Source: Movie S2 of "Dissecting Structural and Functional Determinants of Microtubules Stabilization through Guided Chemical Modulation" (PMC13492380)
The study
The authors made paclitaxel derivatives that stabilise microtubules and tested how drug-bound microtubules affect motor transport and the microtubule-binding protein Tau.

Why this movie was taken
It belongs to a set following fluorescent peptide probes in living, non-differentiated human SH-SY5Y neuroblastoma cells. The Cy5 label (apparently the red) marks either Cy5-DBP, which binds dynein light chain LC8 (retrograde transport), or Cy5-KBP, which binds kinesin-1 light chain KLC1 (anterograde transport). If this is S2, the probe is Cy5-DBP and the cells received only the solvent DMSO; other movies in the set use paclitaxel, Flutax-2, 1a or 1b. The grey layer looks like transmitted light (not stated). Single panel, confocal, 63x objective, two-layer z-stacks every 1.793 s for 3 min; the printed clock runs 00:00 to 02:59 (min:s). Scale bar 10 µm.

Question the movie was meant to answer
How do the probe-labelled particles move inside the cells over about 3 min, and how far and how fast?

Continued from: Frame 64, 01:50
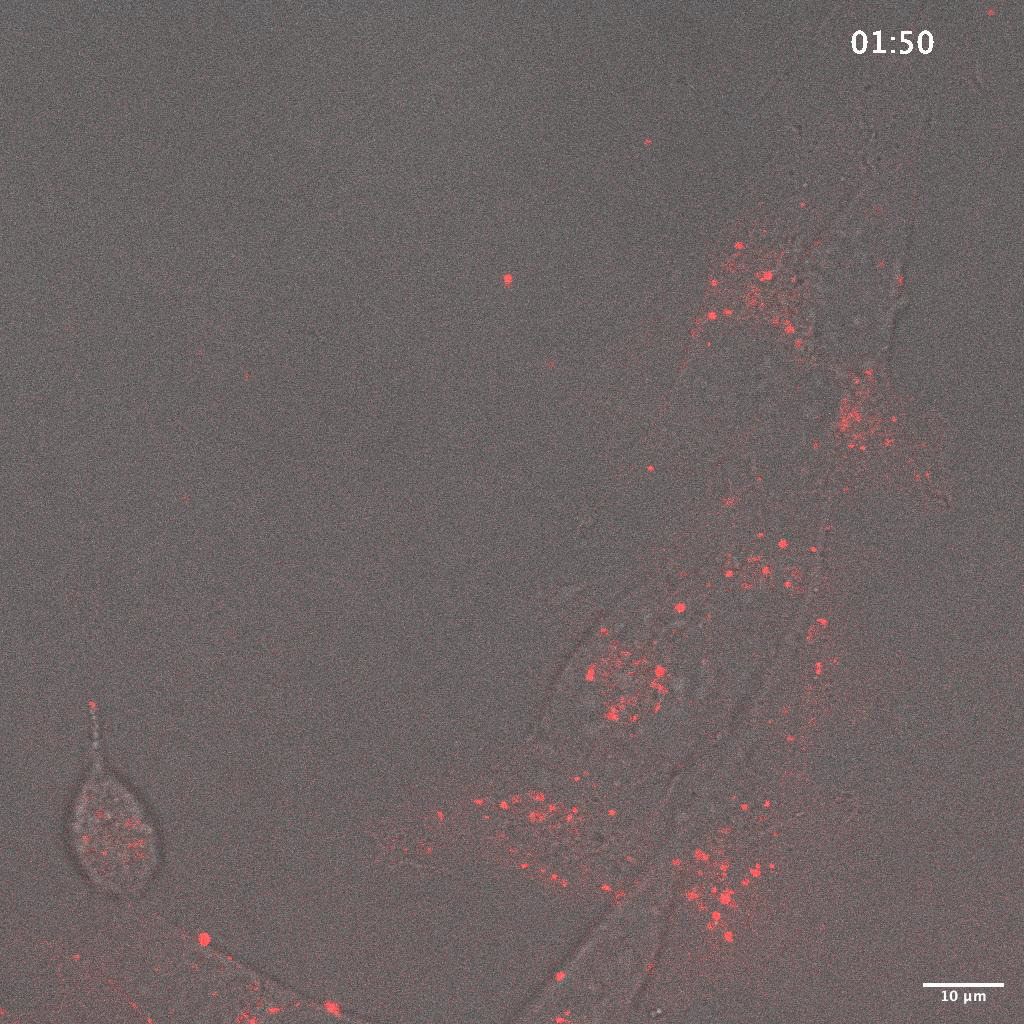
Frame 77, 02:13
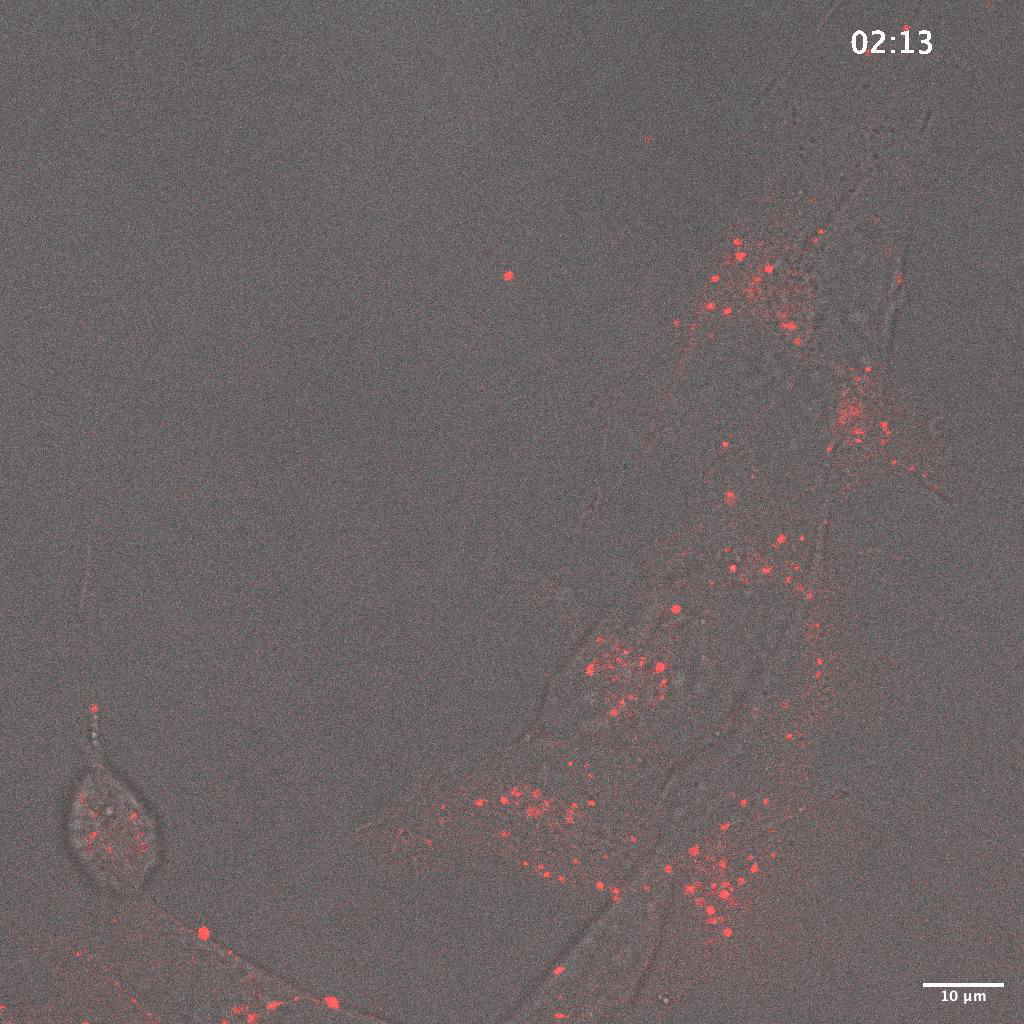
One small cargo now makes the longest run so far. The punctum that had stalled on the upper cell's outer margin sets off again at 01:52, leaves the margin and crosses the cell to stop beyond the central cell's far patch by about 02:10. It covers nearly 9 µm, at about 0.7 µm/s in the fast part up to 02:04, and dims once at 01:57 while staying on line. A stall of about 20 s followed by such a run shows that a parked cargo can re-engage a motor. It heads away from the margin but toward no cluster, so its direction does not name the motor.

In the lower cell, the running punctum covers roughly another 2 µm by 01:57, at about 0.3 µm/s, then stays parked beside the cluster to 02:13. An inward run ending there fits dynein delivery followed by tethering, crowding or motor balance. In the narrow extension, the second runner halts by about 01:54.

In the central cell, a punctum on the margin opposite the cluster leaves a neighbouring one behind and moves about 3 µm toward the more distant patch, mainly between 01:57 and 02:06. Within that patch, a small punctum closes on a larger one and overlaps it by 02:10, which could be contact, fusion or chance superposition. The central cluster holds its arrangement.

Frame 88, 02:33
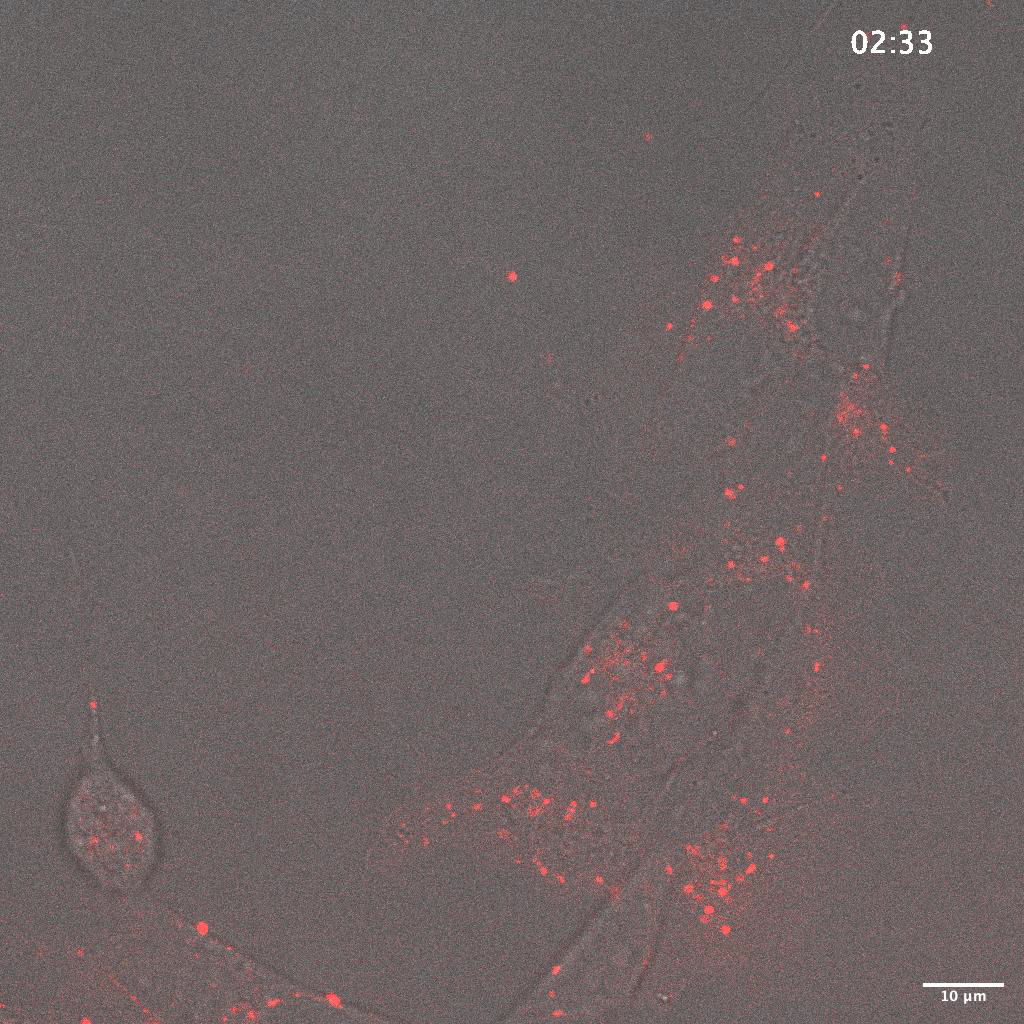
Most labelled cargo is back in local, confined motion, and no punctum makes a long run that can be followed across these 20 s. In the central cell, the cluster keeps its place while its members rearrange. By 02:20 the bright round punctum on its outer edge has become an oblique pair or short streak, and it stays that way. Two touching vesicles separating would explain this, as would one organelle being stretched by motors; this resolution cannot show fission.

A punctum brightens above the cluster and shifts about 1 µm toward it by 02:29, then is gone by 02:33. Another appears about 3 µm below the cluster at 02:31, round at first and elongated by 02:33. No path connects either to the cluster, so both could be focus changes.

The lower cell's chain of puncta largely persists, as does the punctum parked beside its cluster, consistent with tethering or balanced motors. The long-distance runner beyond the central cell's far patch also stays where it stopped. The isolated extracellular spot still wobbles by about 0.5 µm, so displacements of that size inside the cells need not be active transport.

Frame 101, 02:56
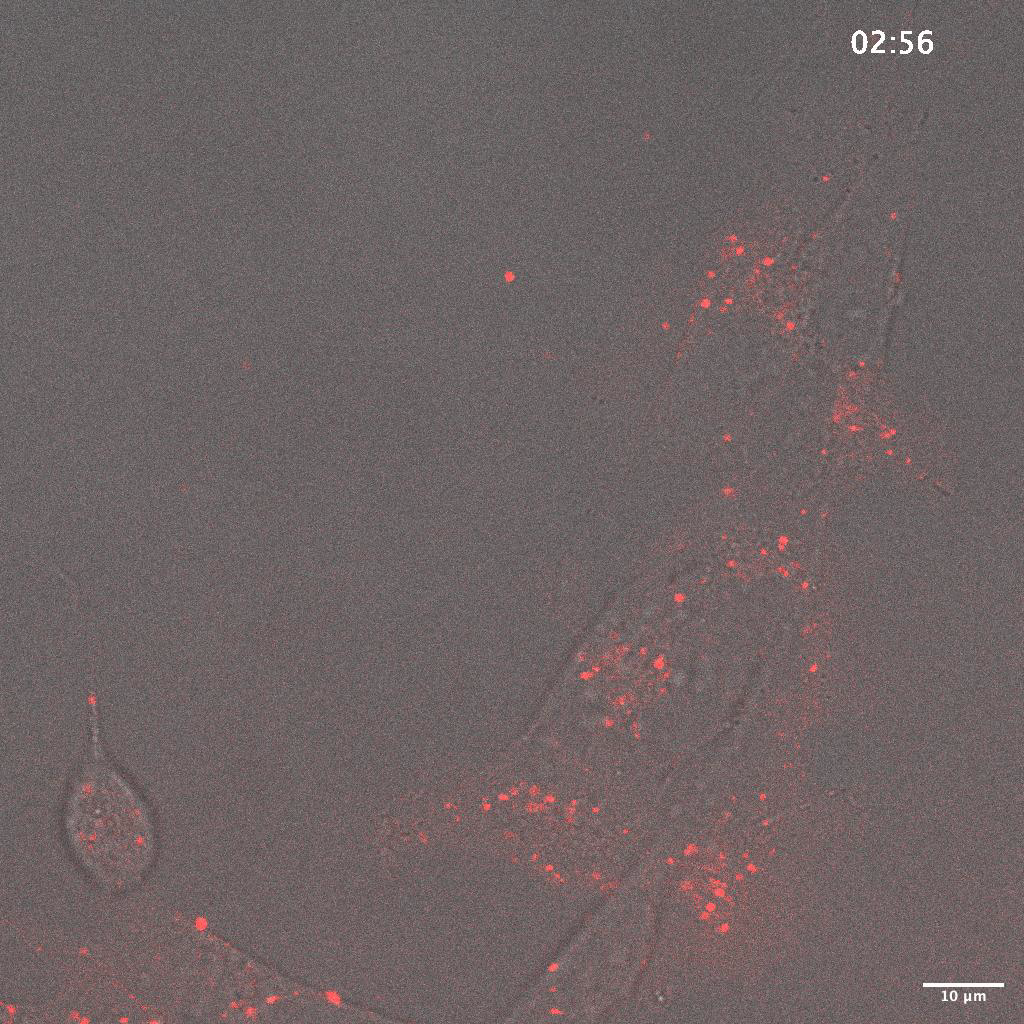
Most labelled cargo still jostles in place while a few particles take short, reversible steps. In the central cell, the large punctum just above the cluster moves about 1.3 µm between 02:36 and 02:42, away from the cluster's brightest member, holds until 02:50, then slips back about the same distance by 02:54. That member barely shifts, so bulk flow is unlikely; brief bursts from opposing motors fit, though an elastic tether could do the same.

In the probe-rich wedge adjoining the upper cell, a bright punctum moves about 2.5 µm inward between 02:41 and 02:52, near 0.25 µm/s, and then starts back.

The elongated punctum below the cluster turns round and elongated by turns and shifts 2–3 µm sideways past the cluster by 02:48, at about 0.2 µm/s. Its changing shape could be an organelle pulled by motors or two particles overlapping, so its identity is uncertain. A punctum reappears above the cluster by 02:34 and is lost again by 02:52, so its earlier loss was probably movement through focus rather than exit.

Overall, the traceable runs cover about 2–9 µm at 0.2–0.7 µm/s. Motors here seem to move cargo intermittently, though the probe and treatment are unconfirmed.

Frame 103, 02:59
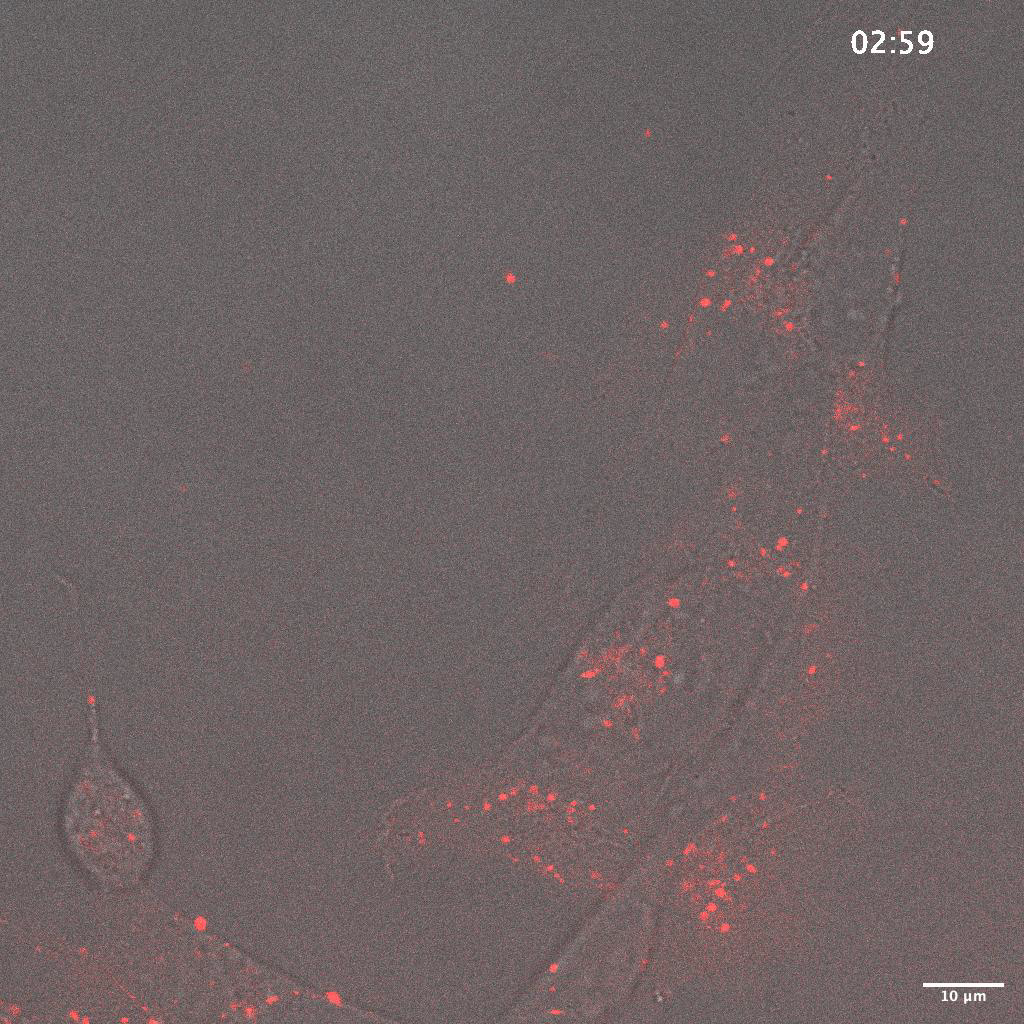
The last seconds bring more short steps with reversals, not long-range delivery. In the central cell, the large punctum above the perinuclear cluster, nearly still since 02:56, steps back about 1 µm toward the cluster by 02:59, roughly 0.5 µm/s. The cluster's brightest member stays in place, so bulk flow is unlikely. This is its second such backward step in under 10 s, a to-and-fro that fits cargo held by opposing motors, though recoil on an elastic tether would look the same.

In the probe-rich wedge adjoining the upper cell, two nearly touching puncta separate again: one stays while the other, which had come inward, moves about 1 µm outward, showing that close neighbours can be driven independently. The pair on the central cluster's outer edge instead draws into a single streak, which weakens my suggestion that a vesicle was dividing there.

Most other cargo holds its place, and the few losses and gains could be focus. Over three minutes, then, these cells mostly keep labelled cargo confined, with runs of up to nearly 9 µm, inward and outward, in a minority; this movie alone cannot assign them to a particular motor or treatment.

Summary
SH-SY5Y cells move cargo along microtubules, with dynein generally pulling inward and most kinesins outward. Tethers, crowding and opposing motors can hold that cargo still. Here, most probe-labelled particles, probably endosomes or lysosomes, stayed confined in clusters beside probable nuclei from 00:00 to 02:59, jostling by about 1 µm or less.

A minority made runs, in both directions. In the upper cell, one left the perinuclear cluster outward at 00:00–00:14, one ran inward along the margin at 00:22–00:49 and paused, and a second followed the same margin at 01:18–01:31, stalled for about 20 s, then crossed the cell at 01:52–02:10. In the narrow extension, a punctum went out and back, then ran steadily toward the cell body at 01:31–01:47. A large punctum in the central cell crept toward its cluster at 01:12–01:31. In the lower cell, one moved along the margin at 00:26–00:42, one left the cluster at 01:26–01:36, and one sped up after 01:45 and parked beside the cluster by 01:57. Later movement was mostly short steps and reversals. This pattern fits intermittent pulling by opposing motors against restraint, but neither motors nor microtubules were visible.

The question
The movie answers this partly. With drift removed, the median displacement over about 18 s is 0.4 µm; about one in nine such intervals exceeds 1 µm and about one in forty exceeds 2 µm. Traceable runs cover about 2–9 µm at 0.2–0.7 µm/s and end in pauses, reversals or loss of signal. The clearest frames are 00:00–00:14 and 00:22–00:49 (upper cell), 01:12–01:31 (central cell), 01:31–01:47 (narrow extension, nearly 8 µm), 01:45–01:57 (lower cell) and 01:52–02:10 (upper cell, nearly 9 µm). Many runs went inward, as dynein cargo might, but several went outward or along a margin.

Focus changes and crowding blur identities, and frames 1.8 s apart could miss fast runs. The movie cannot identify the motor, confirm the probe or show a drug effect; that needs population tracking across the matched movies.

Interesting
1. In the large cell at the lower left, two big marginal puncta move apart by about 5 µm between 00:22 and 02:59, mostly by 01:45 and mainly because one of them moves. At about 0.05 µm/s this is several times slower than the runs, so the margin may be stretching rather than motors pulling. The separation is fairly certain, the cause is not. A membrane label with low-dose nocodazole or an actomyosin inhibitor would help separate these.

2. The rounded cell's thin process holds signal about 6 µm from the body at the start, which lies 2–3 µm further out by 01:01; a punctum then stays parked about 9 µm from the body to 02:59, at the end of the thicker, sometimes beaded stretch. Cargo may be trapped where the process narrows or at a microtubule gap. I am moderately sure the parked signal is a single particle, less sure it is the one that moved out. Live tubulin labelling and photobleaching would test for blocked traffic.

3. In the wedge adjoining the upper cell, puncta occupy the outer region by 01:45 and form a line toward a thin tip at 02:13, and one nearer the cluster moves 2.5 µm inward and partly back after 02:41. This could be two-way transport on a shared track, but focus may explain the line, so confidence is low. Faster full-depth imaging with tubulin and organelle markers would decide.

